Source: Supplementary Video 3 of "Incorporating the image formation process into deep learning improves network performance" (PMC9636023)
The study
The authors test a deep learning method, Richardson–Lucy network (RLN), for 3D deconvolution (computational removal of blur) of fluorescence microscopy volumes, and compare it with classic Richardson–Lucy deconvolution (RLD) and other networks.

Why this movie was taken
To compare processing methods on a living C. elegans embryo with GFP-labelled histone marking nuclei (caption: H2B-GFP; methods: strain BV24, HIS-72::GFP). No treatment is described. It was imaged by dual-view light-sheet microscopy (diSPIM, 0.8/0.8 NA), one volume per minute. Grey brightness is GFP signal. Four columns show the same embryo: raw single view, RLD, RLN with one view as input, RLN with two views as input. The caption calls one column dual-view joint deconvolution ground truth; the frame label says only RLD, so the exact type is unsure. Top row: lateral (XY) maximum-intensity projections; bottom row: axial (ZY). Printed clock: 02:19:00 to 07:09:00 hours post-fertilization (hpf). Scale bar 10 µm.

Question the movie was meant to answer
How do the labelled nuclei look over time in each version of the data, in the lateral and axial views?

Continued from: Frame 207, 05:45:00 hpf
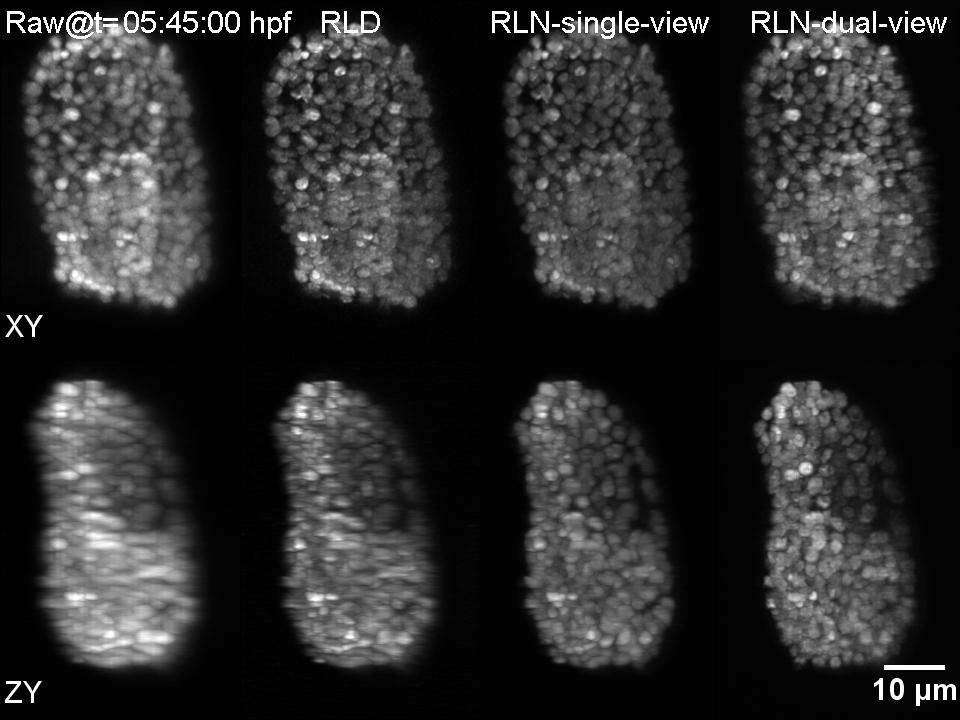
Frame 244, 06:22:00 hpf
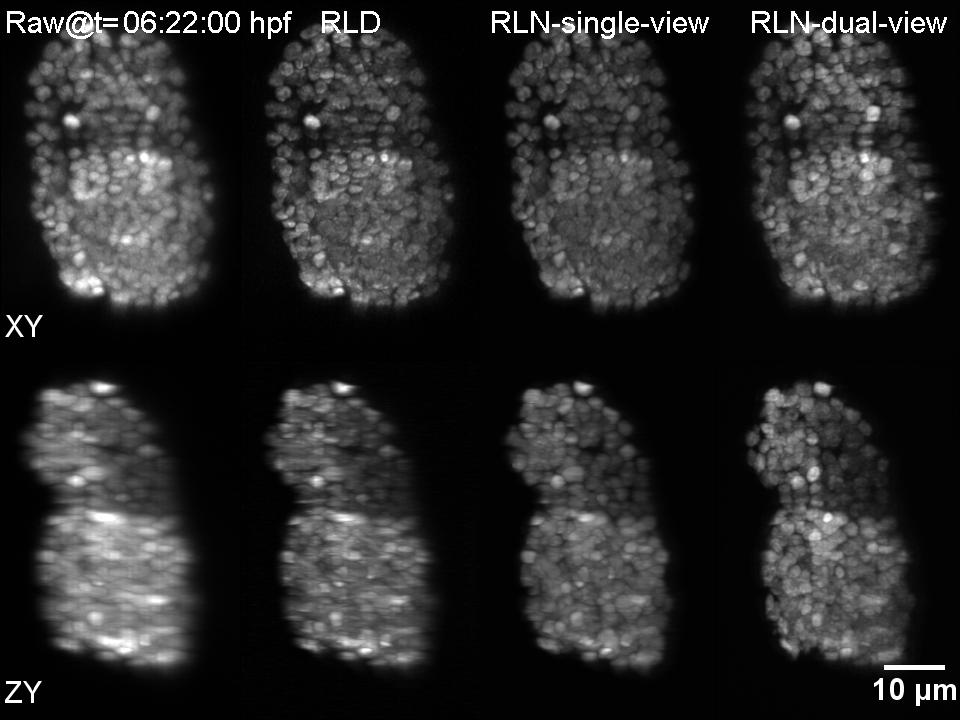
The embryo folds ventrally and takes on the comma shape. In the axial view, the shallow concavity on the better-lit face sharpens steadily from 5:51 and is a clear notch by 6:03. By 6:22 it is a nucleus-free wedge roughly 5 µm below the bulging lobe of the sparser half. The opposite face shows no matching notch, so the body is bending rather than pinching all round. This strengthens the reading of the notched face as ventral and the crowded half as the head. In C. elegans at this age, the epidermis has normally enclosed the body and its actomyosin begins squeezing it longer; that probably drives the fold, though neither epidermal edges nor actin is labelled here.

At the fold, the dense head mass ends abruptly against dim nuclei aligned in transverse rows, perhaps compressed or intercalating trunk cells. Few convincing mitotic figures remain, so movement now dominates over division. The two bright, round nuclei in the sparser half stop separating at about 15 µm by 5:48 and remain 13–15 µm apart on opposite sides through 6:22. Germline precursors normally sit side by side, so that identity is unlikely; a bilateral somatic pair fits better but is unproven. Bright compact bodies at the head tip could include dying cells.

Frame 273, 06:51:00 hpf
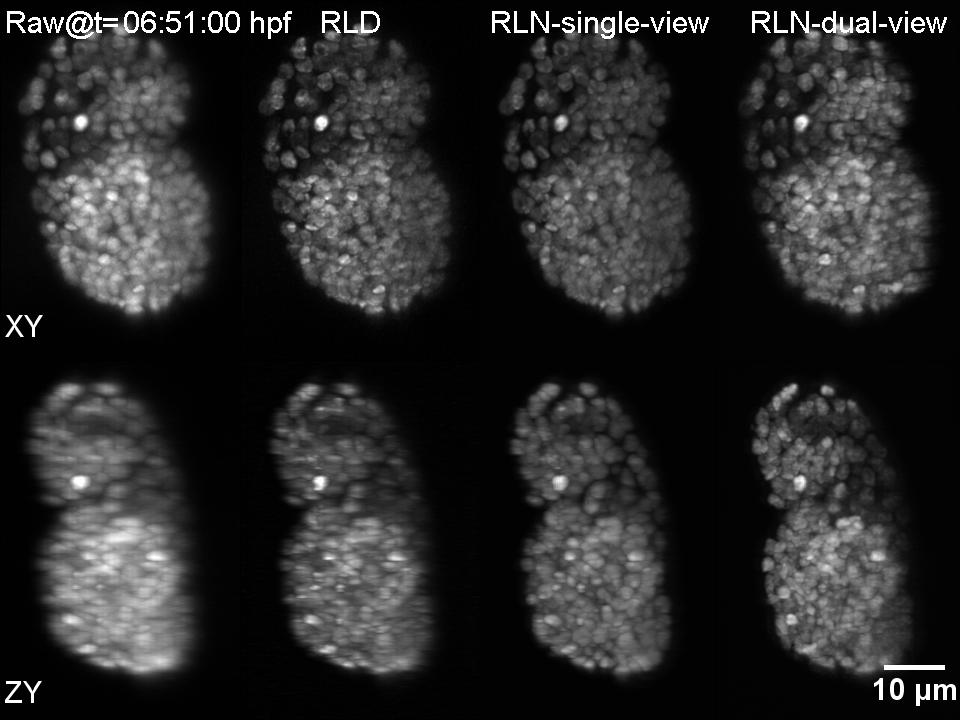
The comma-shaped embryo rolls about its long axis inside the eggshell, bringing its ventral fold into lateral profile. At 6:22 the notch is clear only axially; from about 6:36 an indentation develops along one side in the lateral view. Nuclei move fastest at 6:42–6:48. The lateral notch is deepest, near 6 µm, at 6:44, while the axial notch shallows from about 6.5 µm at 6:44 to 4 µm by 6:52. The body is therefore mainly turning, not unbending. Elongation may force a bent body to reorient in the shell; muscle-driven movement is known to start later, after roughly the 1.7-fold stage (PMC11189629), and is probably not needed.

The roll exposes large, well-spaced nuclei opposite the notch in the tail half, as expected for dorsal epidermis and perhaps gut, while smaller nuclei crowd the ventral side. This supports the dorsal–ventral reading.

The head-tip bright cluster fades by 6:46, through either rotation or clearance of dying cells. The bright bilateral pair cannot be followed reliably through the roll. A tail-half nucleus then brightens more than twofold between 6:46 and 6:48 with little change in depth, and stays bright to 6:51. Rapid chromatin condensation, in mitosis or cell death, fits this better than a germline nucleus.

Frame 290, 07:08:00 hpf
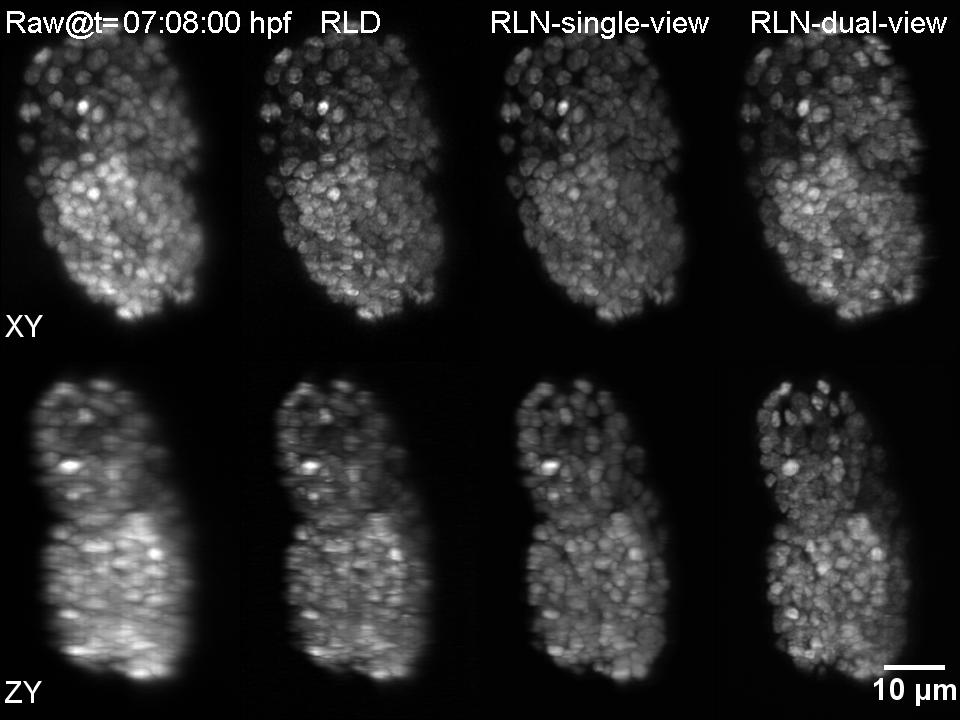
The embryo goes on from comma shape into early elongation as its tail half extends along the head. Between 6:51 and 7:08 the apex of the ventral fold moves about 5–7 µm headward and narrows to a cleft, while its depth falls only slightly in either view, so rolling alone no longer explains the change. The lobes are probably pressing together as the body lengthens. In C. elegans, epidermal actomyosin contraction provides the main force for early elongation (PMC6027879), but actin is unlabelled here. The head also narrows and its outline slants. A small, brief shift of nuclei across the body around 7:05 interrupts the otherwise gradual movement.

From about 6:59 a small indentation forms at the head tip between clusters of nuclei, possibly the anterior sensory depression where the mouth opens.

The very bright tail-half nucleus stays condensed throughout and from about 6:53 is usually visibly two-lobed, with its lobes about 2 µm apart and no further separation. Anaphase would have moved the masses apart within minutes, so a fragmenting dying nucleus or two condensed nuclei in contact is likelier. A dimmer, rounder neighbour accompanies it from 6:59. No division wave appears, so morphogenesis still dominates.

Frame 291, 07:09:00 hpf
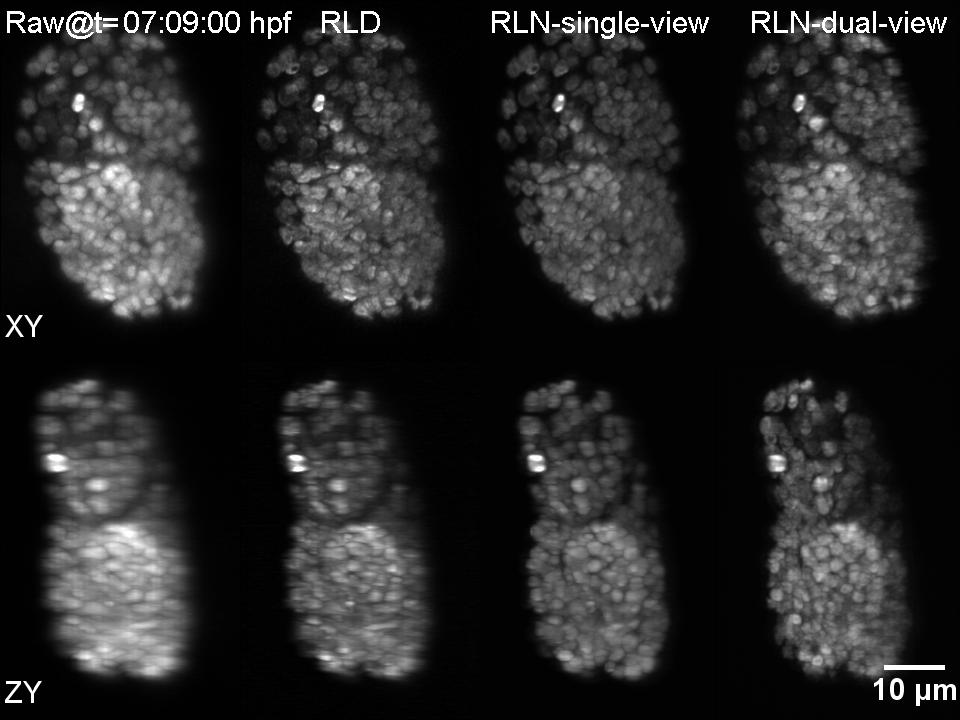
The embryo abruptly shifts its body inside the shell: within one minute nuclei throughout the head and tail change position and depth, while the overall outline alters little. The frame-to-frame change is about two and a half times the usual level, well above even the fastest minute of the earlier roll, and the head and tail halves move in different directions, so the whole embryo did not simply drift. The bright mid-head nuclei lose their previous positions, and axially a curved dark lane sets off the tail-half nuclei beside the fold. A first muscle twitch is a likely cause, because twitching normally begins near this age. However, muscle is unlabelled, muscle-driven movement is placed after about the 1.7-fold stage (PMC11189629), and this fold looks earlier, so a quick passive shift remains possible.

The very bright tail-half object now lies nearer the better-lit face, again as two compact masses about 2 µm apart. It already had this two-lobed shape for most of the time since about 6:53, so neither a new anaphase nor doubling by movement during the scan is needed. Similar brightness and shape favour the same object turned by the jump, with a dying, fragmented nucleus the leading guess. The jump still leaves identity uncertain.

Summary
The C. elegans embryo first multiplies its cells by lineage-timed divisions, then moves them to build a body, all inside a fixed shell. HIS-72::GFP in chromatin reports nuclear position and condensation. From 2:19, several dozen nuclei divide in clustered waves, each cell passing from clumped chromatin to plate to paired daughters within minutes. One population, probably AB-derived, peaks near 2:37, 3:14 and 3:59, with another dividing out of phase (near 2:53 and 3:33). Daughter nuclei shrink as cells share the egg's fixed volume. After 4:13 interphase dominates, and small bright bodies that persist for 10–16 minutes and then fade are probably dying cells. A looser late round centres on 5:06–5:09 and fades by 5:27. Morphogenesis then takes over: the probable head compacts from 5:20, a bright nuclear pair separates from about 5 to 15 µm between 5:18 and 5:48, and a ventral fold deepens from about 5:39. The body rolls, fastest at 6:42–6:48, and the fold's apex moves headward by 7:08. Epidermal contraction probably drives the bending, and muscle twitching may explain the sudden shift at 7:09, but neither is labelled.

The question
Laterally, nuclei are separable in all versions at 2:19; deconvolution mainly sharpens chromatin, such as the plates at 3:12 and 3:54. Axially, raw nuclei stretch and merge along depth as the embryo crowds. RLD reduces haze but leaves streaks; single-view RLN gives rounder, cleaner nuclei, though some remain merged or elongated. Dual-view RLN separates nuclei best and shows chromatin texture, although its flank nuclei look jagged laterally. At 7:08 the typical width of nuclear features along depth falls from about 2.8 µm in raw data to 2.1 in RLD, 1.8 in single-view RLN and 1.4 in dual-view RLN, close to the 1.3–1.6 µm seen along the body. The movie answers the visual question clearly but accuracy only partly: rounder nuclei are not proof of correct ones, and the streaked RLD column looks single-view, so an unambiguous ground truth is missing.

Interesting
First, main-wave intervals lengthen from about 37 to 45 and then nearly 70 minutes, with the last round looser. Longer DNA replication is likelier than a new G1, since reporters find a clear G1 in very few dividing embryonic cells (PMC9641140). I am fairly sure of the slowing, but unsure that I followed one lineage. Automated lineage tracing with a replication marker would test this.

Second, a tail-half nucleus brightens more than twofold between 6:46 and 6:48, is usually two-lobed from about 6:53, and is probably the bright two-lobed object still present at 7:09. It has lasted too long for ordinary anaphase; a fragmenting dying nucleus is my leading guess, but two condensed nuclei in contact remain possible. A cell-corpse marker and tracking through the jump would separate these.

Third, nuclei shift throughout the body between 7:08 and 7:09, with head and tail moving differently while the outline changes little. I am confident of the rearrangement, but its cause is only a guess: first muscle twitching or a passive shift. Faster imaging with a muscle calcium reporter, and paralysed muscle mutants, would distinguish them.

